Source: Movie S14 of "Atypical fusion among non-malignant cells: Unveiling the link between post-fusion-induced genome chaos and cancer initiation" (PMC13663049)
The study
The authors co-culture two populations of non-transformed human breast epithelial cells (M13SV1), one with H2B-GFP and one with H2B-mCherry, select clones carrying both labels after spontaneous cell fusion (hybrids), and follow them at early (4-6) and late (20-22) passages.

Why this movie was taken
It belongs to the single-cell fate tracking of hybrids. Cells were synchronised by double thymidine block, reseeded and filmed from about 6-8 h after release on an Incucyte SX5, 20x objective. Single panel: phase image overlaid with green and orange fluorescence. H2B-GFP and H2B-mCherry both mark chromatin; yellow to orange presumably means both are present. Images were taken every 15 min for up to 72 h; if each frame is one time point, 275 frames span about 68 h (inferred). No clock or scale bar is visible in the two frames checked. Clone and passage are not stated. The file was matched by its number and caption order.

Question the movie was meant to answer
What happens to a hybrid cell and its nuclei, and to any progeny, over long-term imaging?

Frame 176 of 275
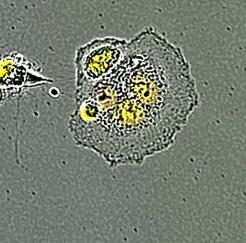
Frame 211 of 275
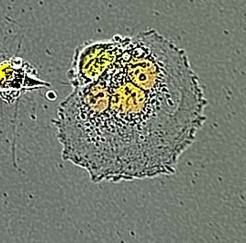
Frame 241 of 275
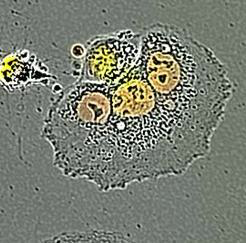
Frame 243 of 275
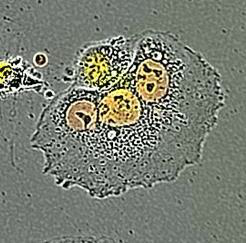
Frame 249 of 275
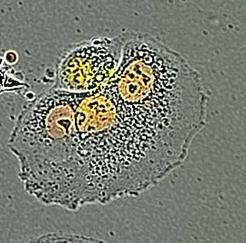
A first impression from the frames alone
Nuclei in one cytoplasm drift to different H2B label balances. Seen: all three nuclei start mostly GFP-rich after division and drift toward H2B-mCherry over the following interphase, but unequally. The initially smallest nucleus changes most, while the largest, in the middle, stays most GFP-rich. The small partner, from the same division, hardly drifts. Known: nuclei in a common cytoplasm should draw on shared newly made histone. Inference: small nuclei may take up proportionally more new histone relative to old, nuclei may replicate asynchronously, or exchange may be locally restricted. Old GFP histone would then act as an unintended age marker for chromatin. Overlay scaling could affect the size but hardly the ordering of nuclei in the same frame.

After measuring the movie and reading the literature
Sister nuclei in one giant cell change colour unequally
In one giant hybrid cell, the only one seen to do this, three nuclei that start with nearly the same mix of green and red histone label all become redder, and the one that starts smallest changes about twice as much as the other two; the cause is untested.

This rests on one cell with three nuclei, and 0 of 2 other movies with multinucleated cells repeat it. The tests that would settle the cause (raw channels, DNA stain, EdU, membrane marker, photobleaching) cannot be run on a compressed overlay.

Hybrid chromatin carries two stable tags, H2B-GFP and H2B-mCherry. If a cell makes them in a new proportion, a nucleus that adds more histone should show more of the new mixture. The first reader saw three nuclei of one giant cell shift from yellow to orange by different amounts. That is really there. Soon after mitosis they were alike: at matched orange intensity (frame 152) green was 56, 56 and 54 in left, middle and right, and 55 in the partner cell. By the last frame it was 28, 44, 41 and 56. The mean display ratio fell from 0.79 to 0.41 in the left nucleus and by 0.20 in each of the other two. Middle and right thus drift together; one nucleus is the outlier. A dead cell in the field kept its ratio, so global scaling or GFP-selective bleaching is not enough. The partner's flat line is less secure, because GFP-rich material lies beside it for part of the time.

The explanation is only partly supported. Summed green rose in every nucleus while orange rose faster in the three, which favours dilution of old label over loss of GFP. The left nucleus also grew most. But growth with equal intake fails on size: the predicted left-middle gap is 0.07-0.10, the observed one 0.24. Right gained more orange than middle (4.8-fold against 3.1-fold) and yet fell equally. The partner doubled without drifting. Nearly half the left nucleus's fall came while its summed orange rose only 1.3-fold, although such small radii are poorly measured. A redder intake, or a larger unbound pool, in the left nucleus fits better but is untested, and display nonlinearity may enlarge the gap.

In the preceding interphase, two cells with a visible boundary also diverged, so differing balances are ordinary between cells; divergence inside one outline is the unusual part.

The source passages read do not mention it and Fig. S1 does not show it; Fig. 3B could not be opened. The nearest opened paper reports non-uniform sharing of linker histone between Aspergillus nuclei. What remains new is a single human example with a core histone: modest interest, and a lead for raw data.

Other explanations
1. Equal intake scaled by growth: about 25% for the inequality; evidence for and against above.
2. Asynchronous replication or unequal import. For: known possibility for multinucleated cells. Against: no S-phase or import marker, so untested. About 15%.
3. Nonlinear overlay display. For: in mean values at one late time the three nuclei lie near one line with an offset. Against: equal green at matched orange early, unequal late; dead cell and partner stable. About 15% as main cause; it probably distorts the size of the effect in any case.
4. Separate cells. Against: a bright boundary is seen only towards the partner. No membrane marker. About 5%.
5. Bleaching, maturation or reduced GFP expression. For: could drive the common drift. Against: affects the whole cell, so cannot alone separate its nuclei. Other causes of the inequality together about 5%.
6. Overlying GFP-rich body. It would make the left nucleus greener, the wrong sign; it may inflate the partner.

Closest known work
Nearest opened: PMC6095493 (passages). In Aspergillus, photoactivated H1 and H1-GFP/H1-RFP pass between nuclei in one compartment, non-uniformly and non-reciprocally. Same: two-colour histone, shared cytoplasm, unequal label. Different: fungus, mobile linker histone, nuclei of different colour at first, no nuclear growth. Left as new: a core-histone label balance diverging between nuclei from one mitosis in one human cell, n = 1.
PMC2722729 (search abstract only): mRNAs stay near their nuclei in fly myofibres; a way for shared cytoplasm to be non-uniform.
PMC6721583 (search opening only): asynchronous micronucleated and multinucleated cells; no old/new histone readout.
PMC6899009 (search abstract only): correction of wrong nuclear size in fission yeast.
Dilution of stable H2B-GFP by new synthesis is established knowledge, for which I opened no paper.

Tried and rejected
Automatic watershed tracking lost the left nucleus and merged others; replaced by registered hand-set anchors. A display offset fitted the late means; the matched-intensity comparison showed it is not sufficient. Shared-intake dilution was modelled and is too weak for the spread. The preceding interphase (frames 55 to 100): at orange 50-70 the upper, smaller cell went from green 57 to 47 (at 100, orange 50-70; 44-50 between) while the lower stayed at 53-60; these are two cells with a boundary, split by k-means and identified by position, so divergence is not unique to a shared cytoplasm. The GFP-rich body was noted but not pursued. The MOESM10 small nucleus was not measured separately.

